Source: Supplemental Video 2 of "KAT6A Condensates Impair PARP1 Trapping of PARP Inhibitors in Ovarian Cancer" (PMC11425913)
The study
The authors use human ovarian cancer lines, and versions of them made resistant by two weeks in a lethal dose of the PARP inhibitor olaparib, to ask how KAT6A is distributed in cells and whether this bears on drug response. They compare full-length KAT6A with altered versions.

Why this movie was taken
It shows one altered version, KAT6A-ΔIDR, which lacks amino acids 778-1478, a stretch predicted to be disordered. It is overexpressed with a GFP tag in SKOV3-R cells (olaparib-resistant SKOV3). Green is the GFP-tagged protein; there is no other marker and a single panel. A companion movie shows GFP-KAT6A in the same cell type. Elsewhere the authors count puncta wider than 0.5 µm. The images appear to be confocal. The printed scale bar seems to read 3 µm. There is no clock; the frame interval, whether the 32 frames are a time series or a focus series, and any drug present during filming are not stated.

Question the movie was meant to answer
How is KAT6A lacking this region distributed in the cell, and does it gather into discrete puncta or not?

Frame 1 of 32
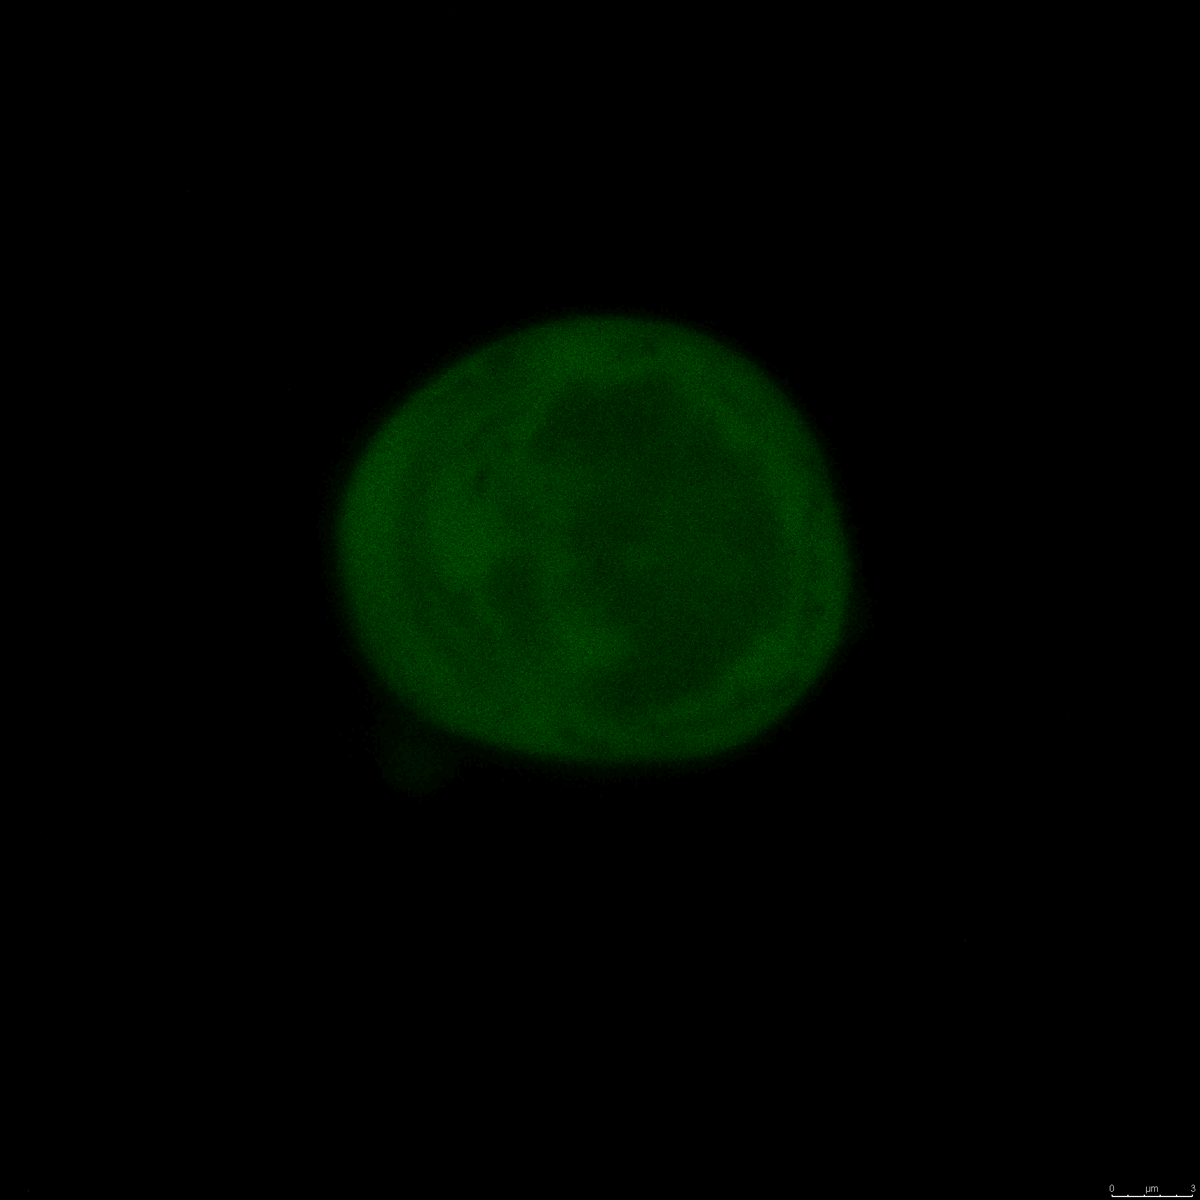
KAT6A is a MYST-family lysine acetyltransferase that normally works in the nucleus. Other work shows it joining BRPF1, ING4/5 and MEAF6 to acetylate histone H3 (PMC11946513). Long disordered stretches in nuclear proteins can make many weak contacts and help them condense into droplet-like puncta. This experiment removes such a stretch (residues 778-1478) and asks whether the remaining protein still gathers, in an ovarian cancer cell selected to survive olaparib.

At the start, KAT6A-ΔIDR is spread diffusely through one rounded cell, about 19 by 16 µm. Its signal is smooth apart from detector noise, and no discrete bright punctum above 0.5 µm shows in this plane. The protein is depleted from a broad off-centre area, about 13 by 8 µm, to roughly two-thirds of its level in the brightest cytoplasm. That area has a scalloped edge without a smooth nuclear rim, and dim streaks run around the peripheral cytoplasm, probably membranes. With the round shape, this suggests a mitotic cell whose condensed chromosomes exclude the protein. An irregular interphase nucleus remains possible without a DNA marker. A smaller dim patch beside the area could be an outlying part of it or an organelle. A faint rounded body at the cell's edge could be a bleb or debris. Dim signal might hide weak clusters, and one frame cannot show whether any form later.

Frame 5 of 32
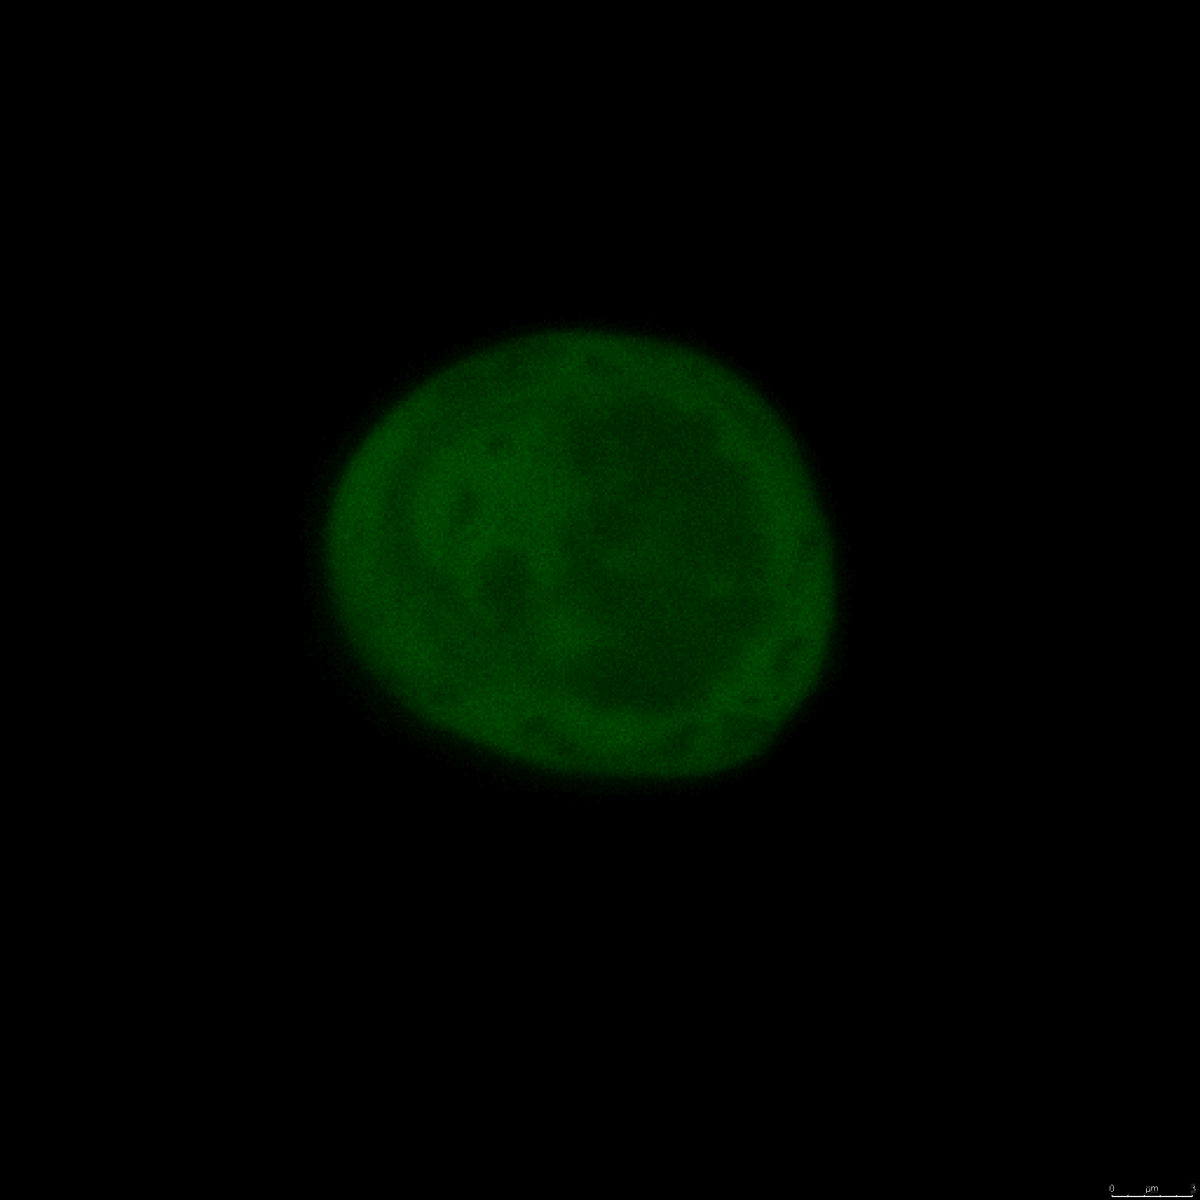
KAT6A-ΔIDR stays dispersed over these frames, and no bright punctum above 0.5 µm forms in either the outer cytoplasm or the large dim area. With residues 778-1478 missing, the protein may lack enough of the weak contacts needed to condense. If the cell is in mitosis, its cycle stage could also keep the protein dissolved, because other IDR-containing nuclear proteins, such as Med1 and Med15, lose most of their foci in mitosis (PMC8597291).

The cell jumps about 1.3 µm in frame 2 and returns, and the dim area keeps its place within it and its scalloped edge. It holds a low, uneven signal, slightly stronger near its middle. Cytoplasm between packed chromosomes, or light from above and below them, would give this; so would a little protein inside a nucleus. An empty vacuole fits less well.

Small dim pockets become clearer in the peripheral cytoplasm, probably vesicles or other organelles moving into the plane. The faint body beside the cell is sharpest in frame 2, then fades, while a small bump on the opposite edge is clear only in that frame. These could be short-lived blebs, or structures crossing the focal plane.

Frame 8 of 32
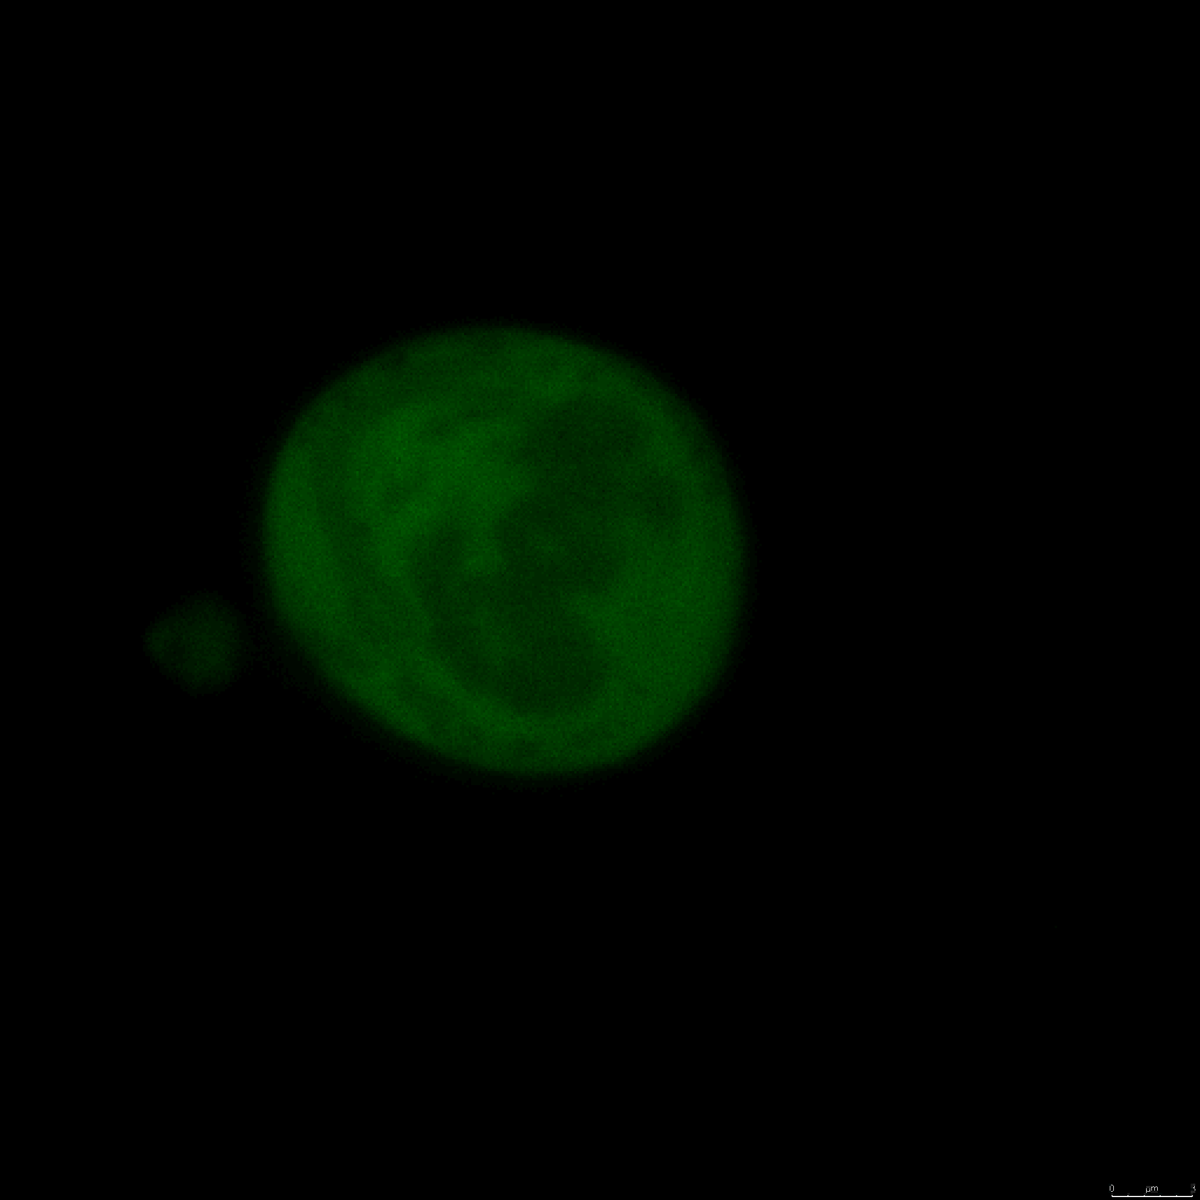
KAT6A-ΔIDR remains dispersed while the cell shifts almost 3 µm and loses its angular corner, becoming rounder. A loosely attached cell could drift or roll like this, and a change of focal plane would also alter its outline.

The dim mass changes most, above all between frames 6 and 7. Protein-rich cytoplasm on its far side widens and cuts into it, and the neighbouring dim pocket joins it, leaving a deeply lobed, finger-edged shape still about 13 µm long. Smooth, bright cytoplasm now lies on both sides of it, while dim streaks and pockets are confined mostly to the outer zone. That layout fits mitosis: other work describes the spindle lying in a membrane-free zone with membranes packed outside it (PMC9066052). The mass is therefore probably the condensed chromosomes, turning from an oblique view toward an edge-on one. Chromosome movement could contribute, and a folded interphase nucleus is not excluded without a DNA marker.

A faint spot inside the mass is dimmer than the surrounding cytoplasm, so it is more likely cytoplasm in a gap between chromosomes than a condensate. The body beside the cell, about 3.5 µm wide, returns in frame 8. It contains GFP signal, so it is probably a bleb or cell fragment moving in and out of focus.

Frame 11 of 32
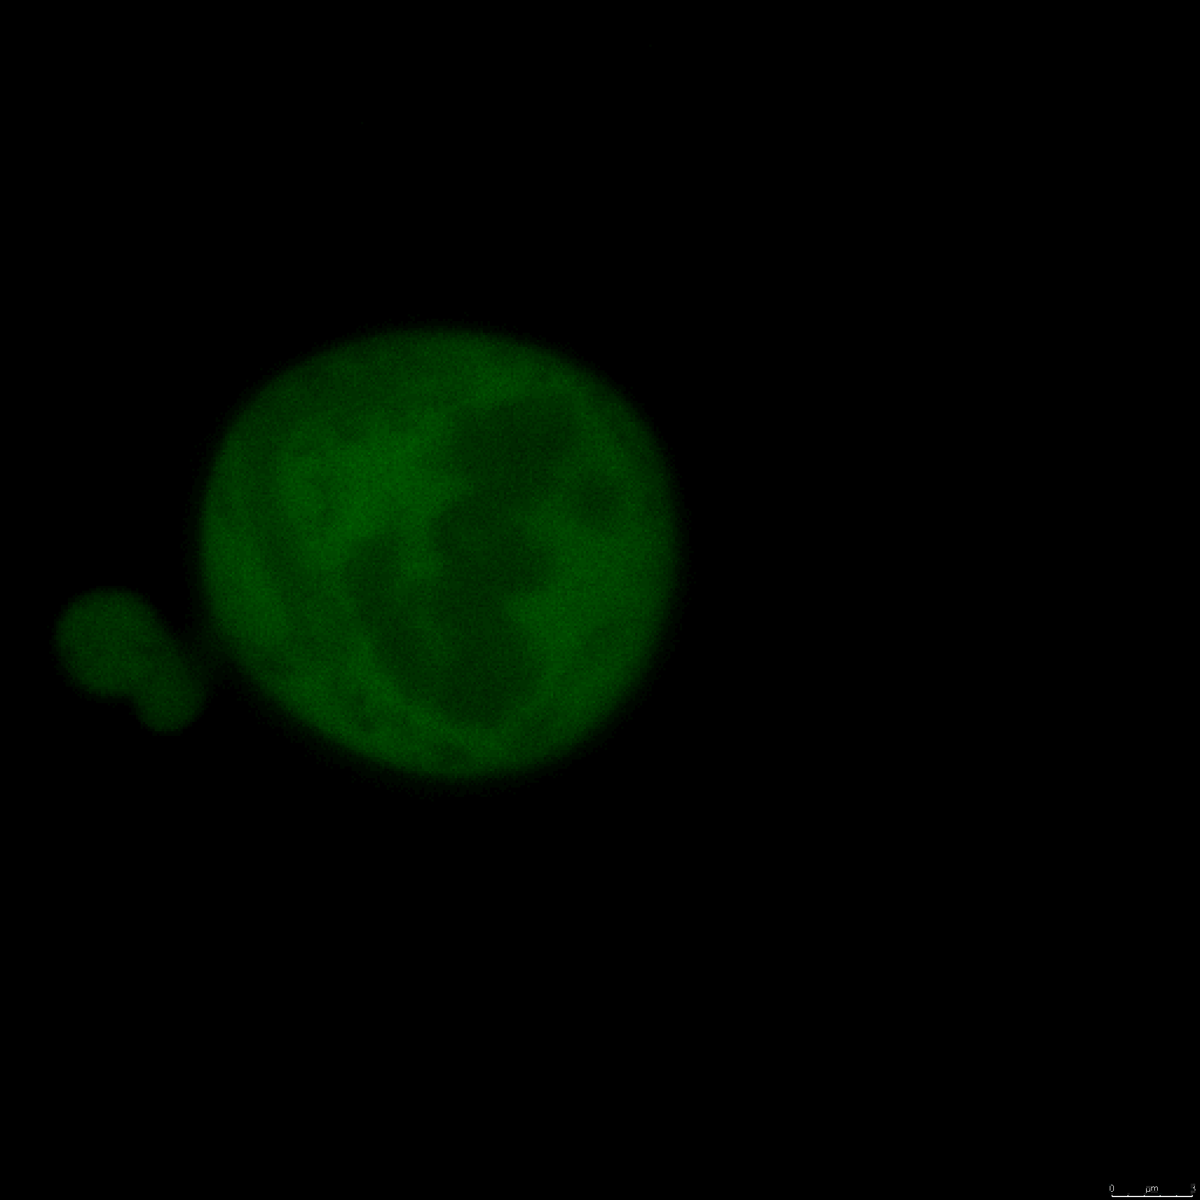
KAT6A-ΔIDR remains dissolved through the cell while the cell slides another 2.4 µm toward the small body, fastest between frames 9 and 10. The dim mass keeps its main lobes and moves with the cell, so this is mainly real drift, not just a change of focus. Its far lobe becomes a separate pocket as protein-containing cytoplasm crosses its neck. If the mass is mitotic chromosomes, this pocket could be a chromosome or small group lying off the main body, or an arm tilting out of the plane. The spot inside the mass never becomes brighter than the cytoplasm, further evidence against a condensate.

The body beside the cell almost disappears in frame 9, returns brighter and about 4 µm wide in frame 10, then has a smaller second lobe on the cell side in frame 11. Faint signal reaches toward the cell, so an attached, cytoplasm-filled bleb now seems likelier than a loose fragment. Contraction of the cortex could push out such lobes, but focus could also reveal them. Even there, KAT6A-ΔIDR spreads evenly, without puncta.

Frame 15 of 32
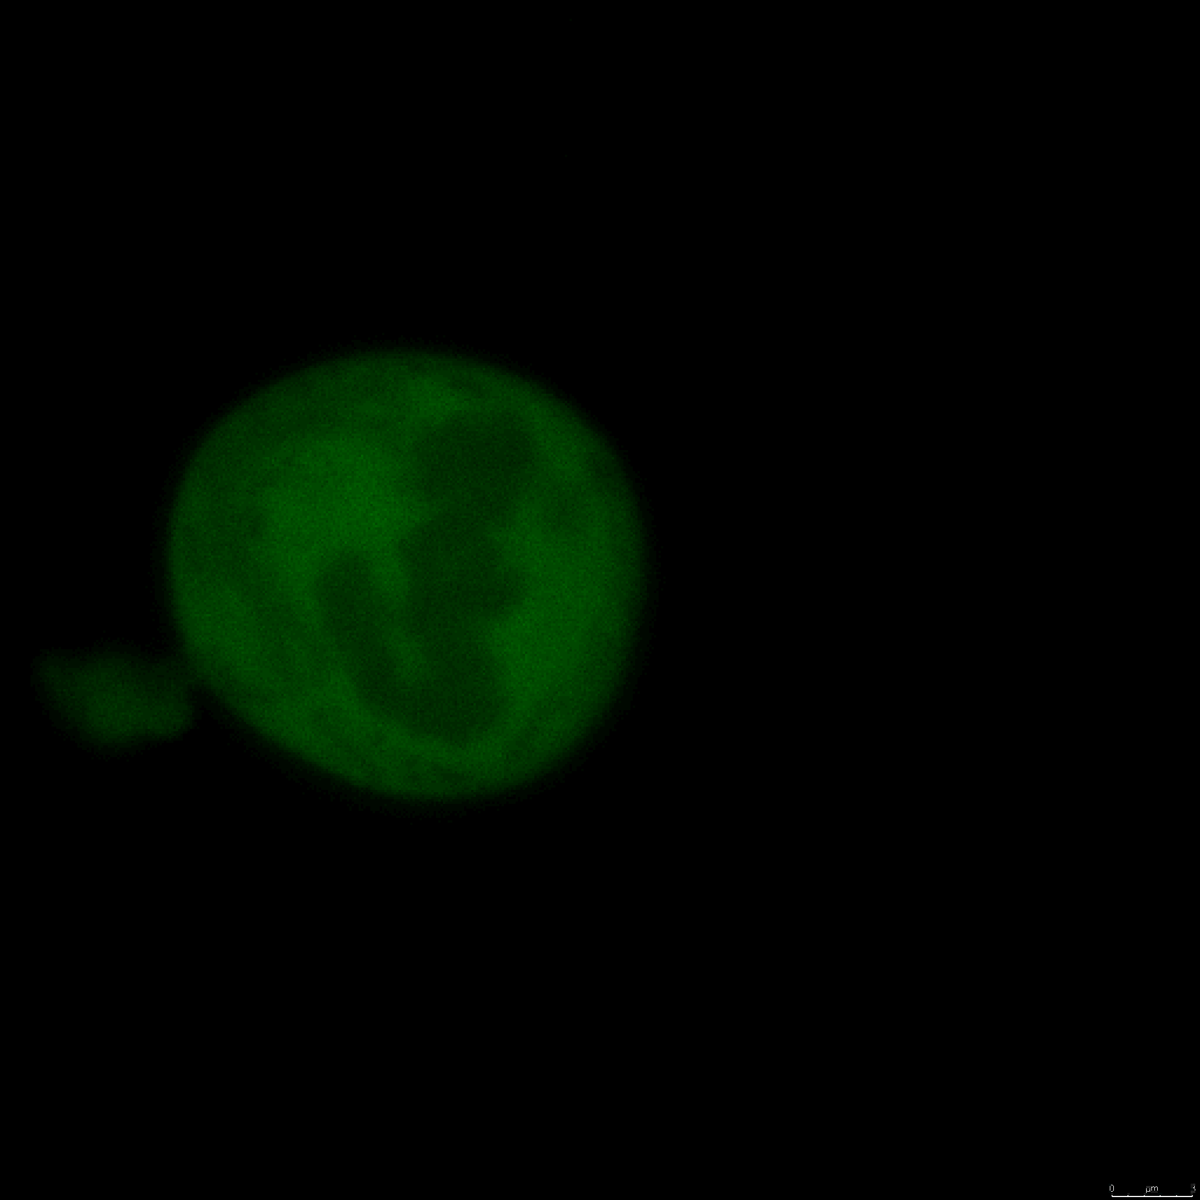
KAT6A-ΔIDR still shows no tendency to condense. It stays smoothly mixed through the cytoplasm, with no bright punctum as the cell moves and its internal boundaries shift. The smooth cytoplasm on either side of the dim mass is now about 1.7 times as bright as the mass itself.

A cleft of protein-rich cytoplasm deepens between two arms of the mass, leaving it roughly U-shaped, while the separate far pocket fades in frames 12-14. A bent sheet or partial ring of mitotic chromosomes turning through the plane could do both; chromosomes in early mitosis often form a curved rosette before they align (PMC5832872). A folded nucleus is less likely, given the fingered outline and the organelle-poor zones beside it. A weak patch inside the mass joins the cleft and looks like cytoplasm in a gap.

The cell drifts nearly 2 µm to frame 14, then partly swings back, as a loosely attached cell might. The side body blurs and dims in frames 13-14 while the cell stays sharp, then returns flatter and almost touching it. This suggests a flexible bleb moving through the plane, though reshaping is possible.

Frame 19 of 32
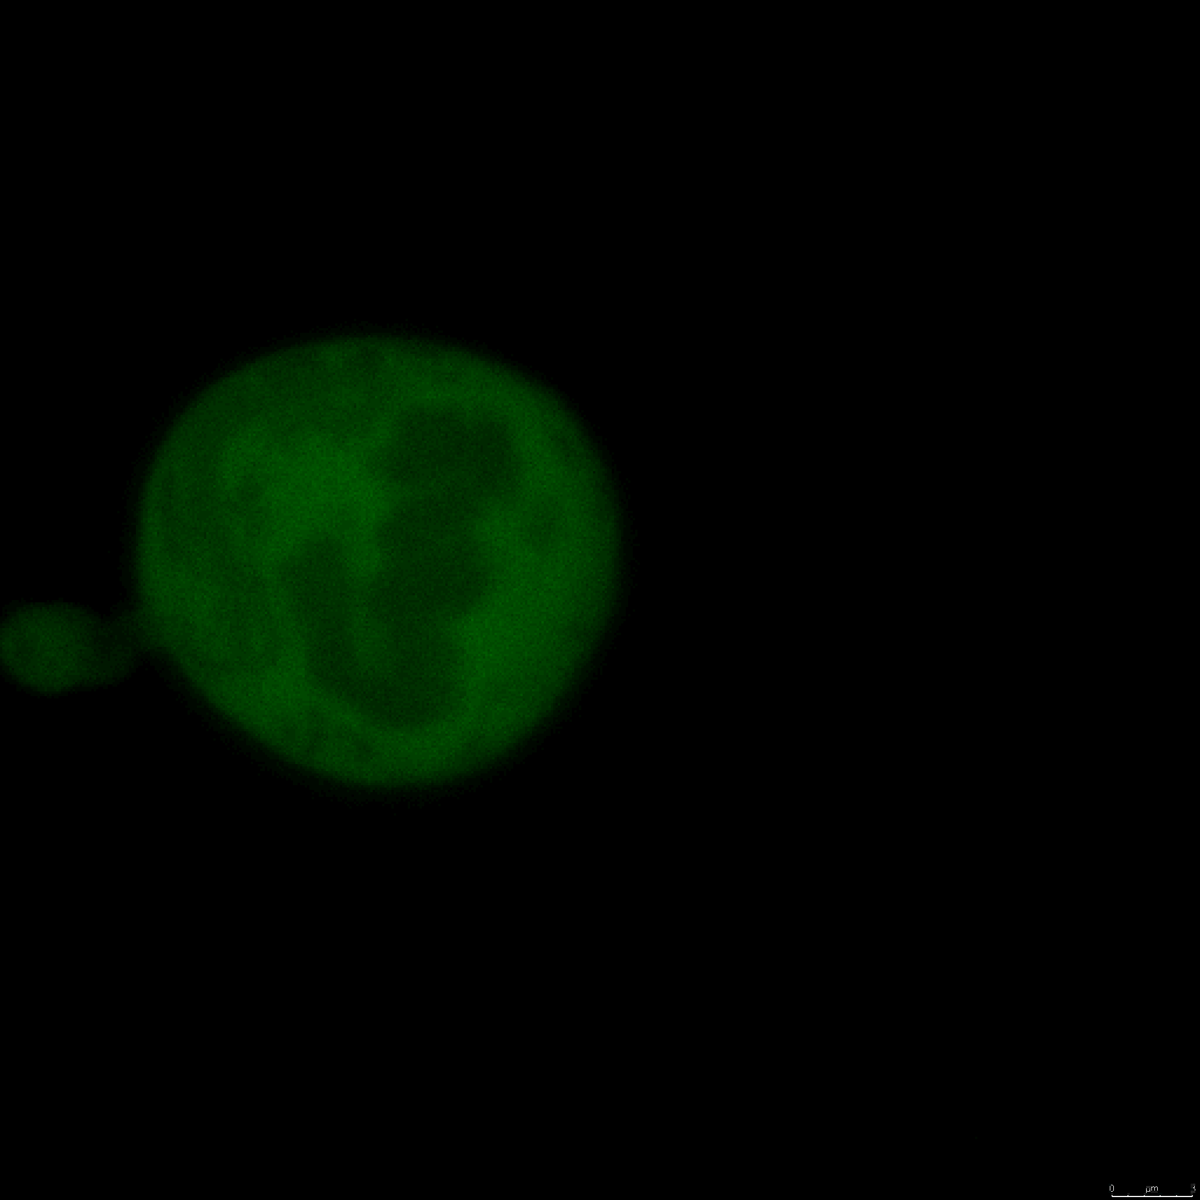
The side body now looks tethered to the cell, which supports reading it as a bleb. Through frame 17 it swings more than 1.5 µm along the cell's flank while the cell barely moves, changing from a flattened, knobbly form to a rounded head about 3.5 µm wide on a dimmer neck. From frames 17 to 19, cell and bleb drift about 1 µm together. Membrane tension could round the head around trapped cytoplasm, though tilting through the focal plane could also reveal that profile.

The U-shaped dim mass travels with the cell and keeps both arms and the cleft, so its bent form is persistent rather than a passing effect of focus. Mitotic chromosomes not yet gathered into one flat plate would look like this, though no DNA marker proves it. The small separate pocket sharpens again in frames 16-17, at the same place beside the mass where it lay in frame 11, then softens. It is therefore probably the same lobe or outlying chromosome crossing the plane; an organelle is also possible.

KAT6A-ΔIDR still forms no discrete bright puncta in the cell body or bleb.

